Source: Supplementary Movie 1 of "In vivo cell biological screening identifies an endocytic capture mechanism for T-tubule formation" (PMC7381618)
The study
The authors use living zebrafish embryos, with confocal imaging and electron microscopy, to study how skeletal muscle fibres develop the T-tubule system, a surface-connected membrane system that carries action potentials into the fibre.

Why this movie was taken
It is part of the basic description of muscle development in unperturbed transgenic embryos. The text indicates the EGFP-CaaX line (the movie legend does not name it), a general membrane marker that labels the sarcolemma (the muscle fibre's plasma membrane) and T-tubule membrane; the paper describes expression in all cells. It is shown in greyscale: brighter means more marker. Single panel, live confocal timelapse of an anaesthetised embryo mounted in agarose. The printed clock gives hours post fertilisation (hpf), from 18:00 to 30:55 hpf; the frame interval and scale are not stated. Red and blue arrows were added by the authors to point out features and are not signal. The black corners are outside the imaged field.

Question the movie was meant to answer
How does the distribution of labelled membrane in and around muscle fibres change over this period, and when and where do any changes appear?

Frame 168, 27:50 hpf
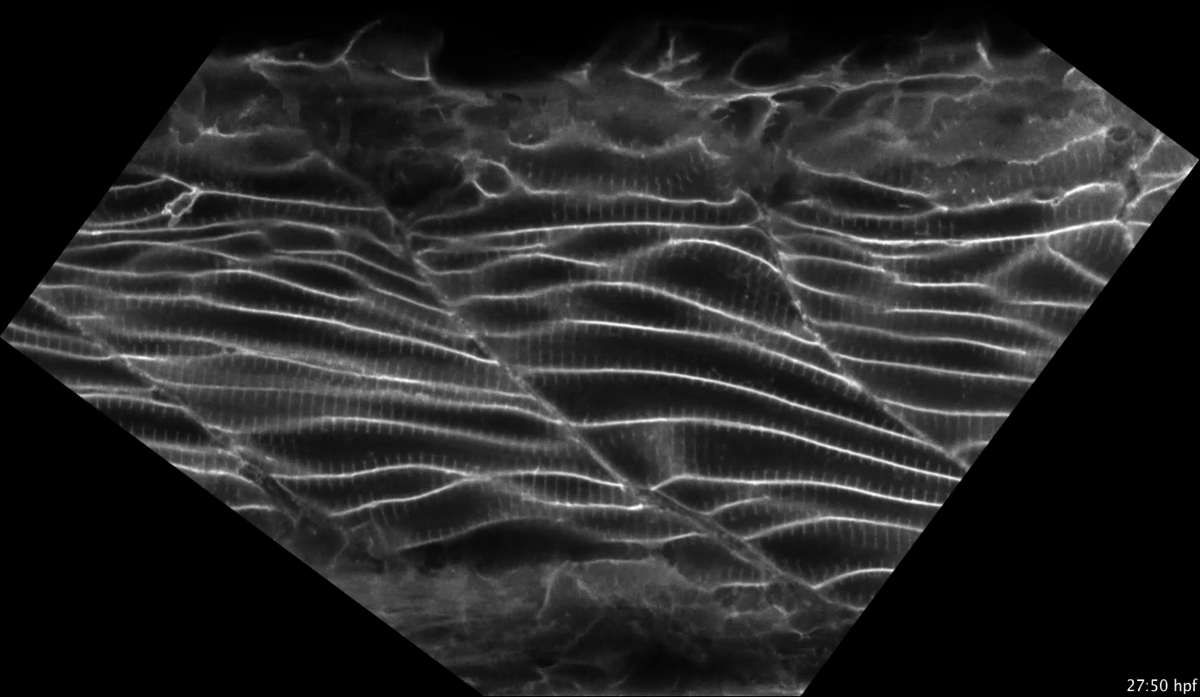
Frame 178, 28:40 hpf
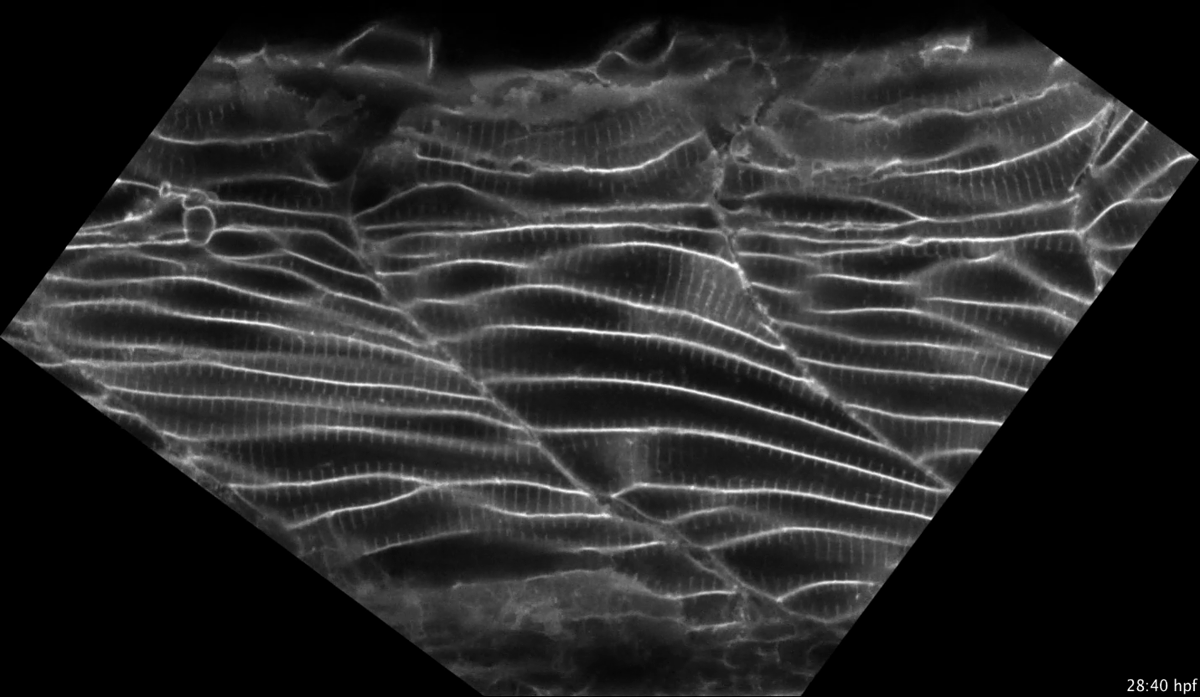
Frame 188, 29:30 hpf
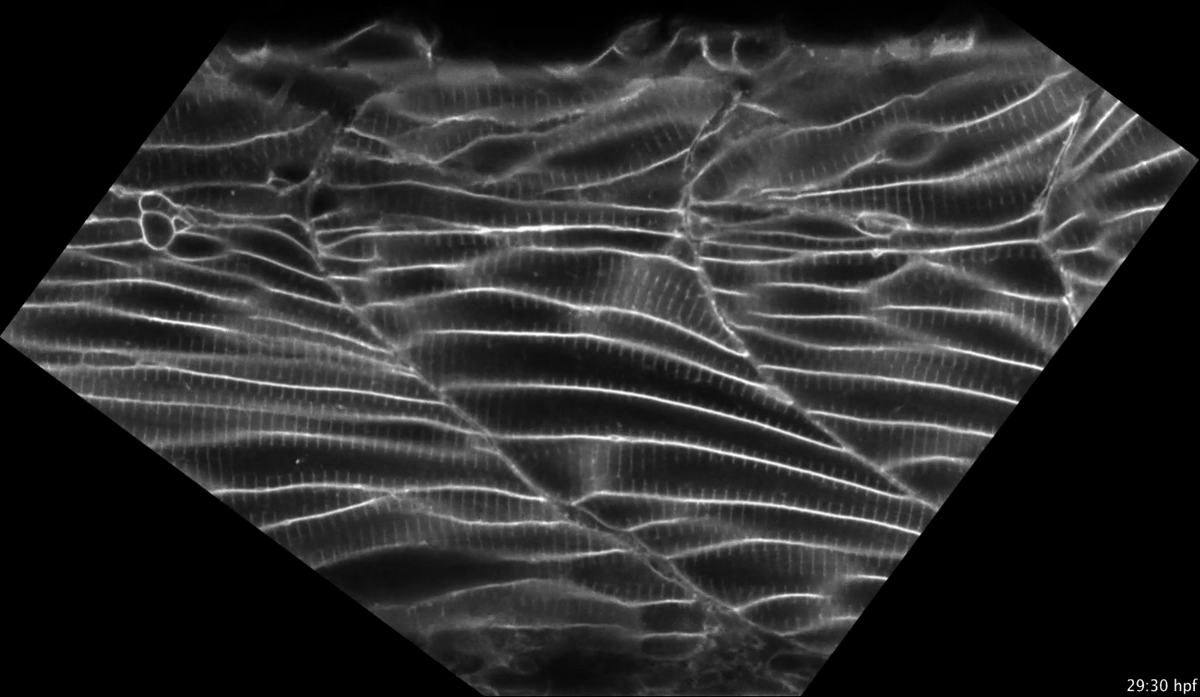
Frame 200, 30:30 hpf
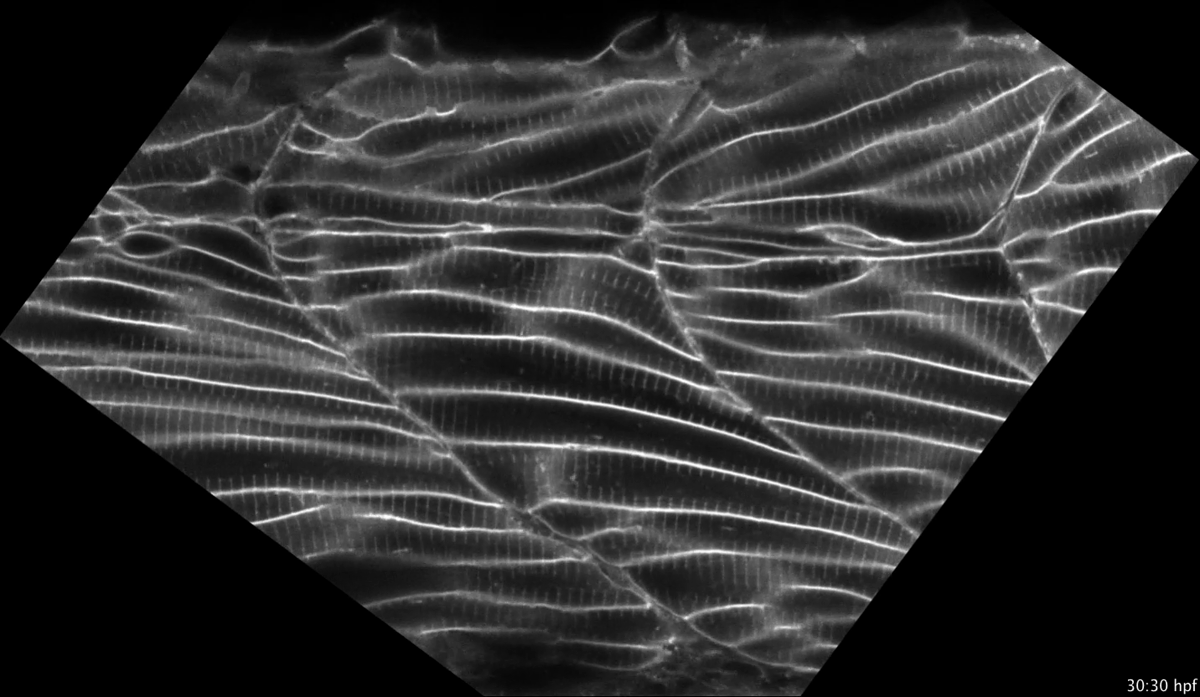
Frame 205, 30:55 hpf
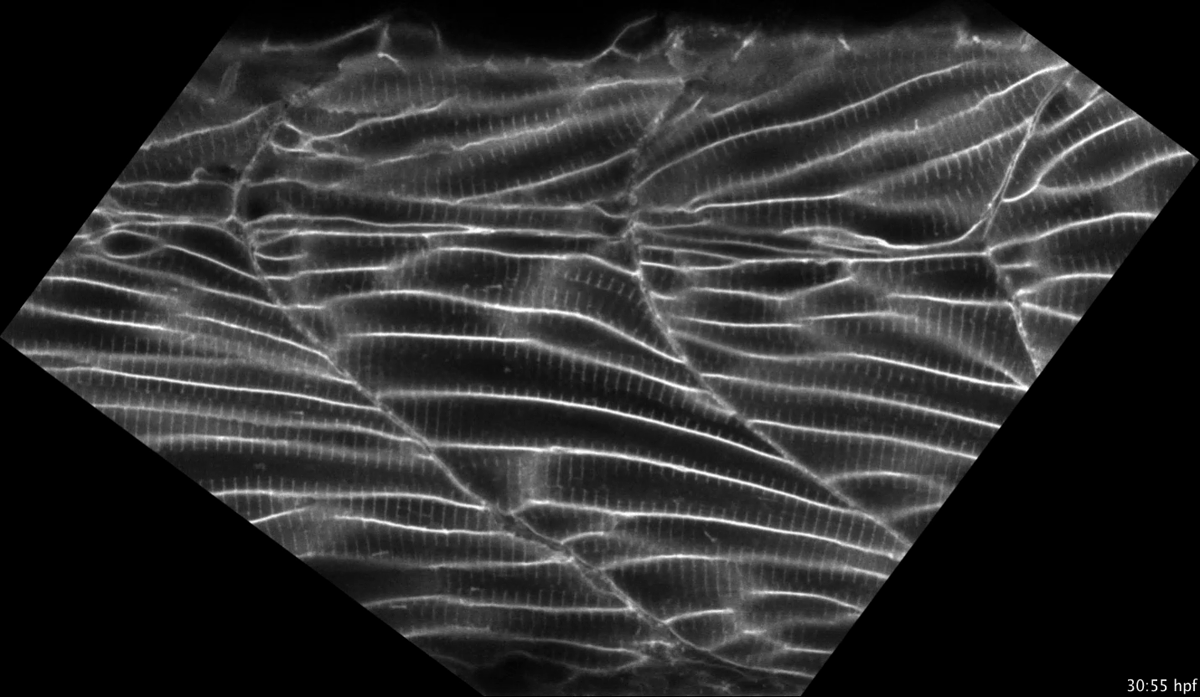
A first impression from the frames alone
Transverse membrane crosses the fibre at its ends before its wide middle. Seen: lines span the tapered end of the ladder fibre from 27:50, and faint lines also span the boundary-facing ends of wider neighbours in the last frames, while the same fibres have dark middles with only peripheral ticks. The first ladder lines cross dark cytoplasm before haze rises. Inference: the network may complete from the fibre ends toward the middle, because the path is shorter, myofibrils fill the end, or nuclei occupy the middle.

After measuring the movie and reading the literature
Muscle-end membrane ladder mostly reflects section depth
In the one muscle fibre followed over time, the ladder of membrane lines that seems to cross its end first behaves like an optical slice skimming under a sloping surface, so it does not show that the fibre's membrane network finishes from the ends inward.

Whether tubules truly fill fibre ends first cannot be settled here: it needs z-stacks over time with nuclear and sarcomere labels, and these movies are single planes.

Young muscle fibres build T-tubules inward from the surface, so for hours each fibre has a shell of short tubules around an empty core. A slice through the core shows ticks along the edges; a slice just under the top or bottom surface shows lines across the full width.

The ladder is real. In one middle-somite fibre, lines with 11 px spacing span the boundary-facing end from about frame 166-168 while the middle is dark. Bright haze comes later, but faint haze already rises with the lines (31-33 against 20-21 at frame 168). The haze then slides toward the middle at about 3 px per frame, the line front 3.5-6 um ahead while measurable. Behind it the end darkens again and lines break into short tick rows. On the opposite side, lines at frame 163 are gone by 174. Growth should accumulate; in this fibre (1 of 1 tracked) the pattern comes and goes, as if a sloping membrane passed through focus. That step is inference.

Other fibres give a mixed picture. Of 6 ends in 4 neighbours, 5 carry more line signal than the fibre's dark stretch, in favour of the first reader; only 3 of those 5 have clearly raised haze. One tapered end is blank and one fibre has a mid-fibre crossing on haze. Over deep pixels, lines follow haze (r=0.55, 0.62 in Movie 2) and boundary distance adds little, yet a modest end excess remains in three of four haze bins here and in one clear bin in Movie 2. In Movie 4 lines follow actin (r=0.71), haze adds nothing once actin is included, and a small boundary effect remains (-0.56 per 10 um). Myofibrils filling the ends is therefore a plausible real contribution.

The source paper already shows inward growth to the midline by 48 hpf, association with myofibrils, an actin-poor core, and glancing sections that resemble this ladder. It makes no end-first claim in what I read, nor did the other papers opened.

The first reader's pattern is there, but the temporal claim, ends before middle, was not seen in any fibre. The tracked ladder is best treated as chiefly a sectioning effect; a small true end bias stays possible.

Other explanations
1. True end-first completion (about 12%). For: 5 of 6 ends carry more line signal than the middle; small end excesses remain in Movies 1, 2 and 4. Against: in the 1 tracked fibre the end darkens again; 1 of 6 ends is blank; 1 of 4 fibres has a mid-fibre crossing. No fibre was seen to complete from end to middle.
2. Static geometry: myofibrils fill the section near ends while a myofibril-poor core or nuclei occupy the middle (about 55% as a contributor, compatible with the main explanation, and the better fit for Movie 4). For: Movie 4 lines follow Lifeact (r=0.71); in actin-rich pixels lines are 6.35, 7.24, 7.25, 5.49 from 1.5-8 to over 25 um; actin is slightly denser near ends (r=-0.29); Fig. 4a shows an actin-poor core. Against: does not explain the travelling haze band; shared depth or bleed-through may inflate r; nuclei not labelled.
3. Local diameter only (about 7%). For: A's longer relative ticks and C's span at narrow ends. Against: B spans at 52 px and not at 33 px.
4. Noise or repeated frames (under 1%): periodicity persists over about 40 frames; the near-identical frames found between 62 and 205 are the annotation hold 64-84.

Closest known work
Nearest: PMC7381618 (opened; source): same tubules, inward growth along myofibrils, glancing-section appearance; makes no end-versus-middle claim found in what I read. PMC3156648 (opened, passages; review): mouse tubules invaginate at the surface and progressively invade the fibre; no order along fibre length in those passages. PMC12062141 (opened, passages; review, mainly cardiac): tubule growth from near the sarcolemma with myofibril maturation. PMC12238821 (opened, passages): zebrafish T-tubule pH reporter, 24-72 hpf. PMC4905656, PMC10281672 and PMC5399620 were search hits only. Left as new: nothing demonstrated; only an untested possibility of a small end bias.

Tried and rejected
Automatic front tracking fails after about frame 188 because the front leaves the window, so later leads in a check were discarded. The Movie 2 period scan in a check was uninformative; 15 px was set by eye, so its micrometre values are approximate. Perpendicular distance to the boundary understates along-fibre distance, which weakens the regressions as a test of end-first order. The first tracked crop was too small and was replaced. Searches found no end-to-middle tubule gradient; few title-and-abstract searches are weak evidence of absence.

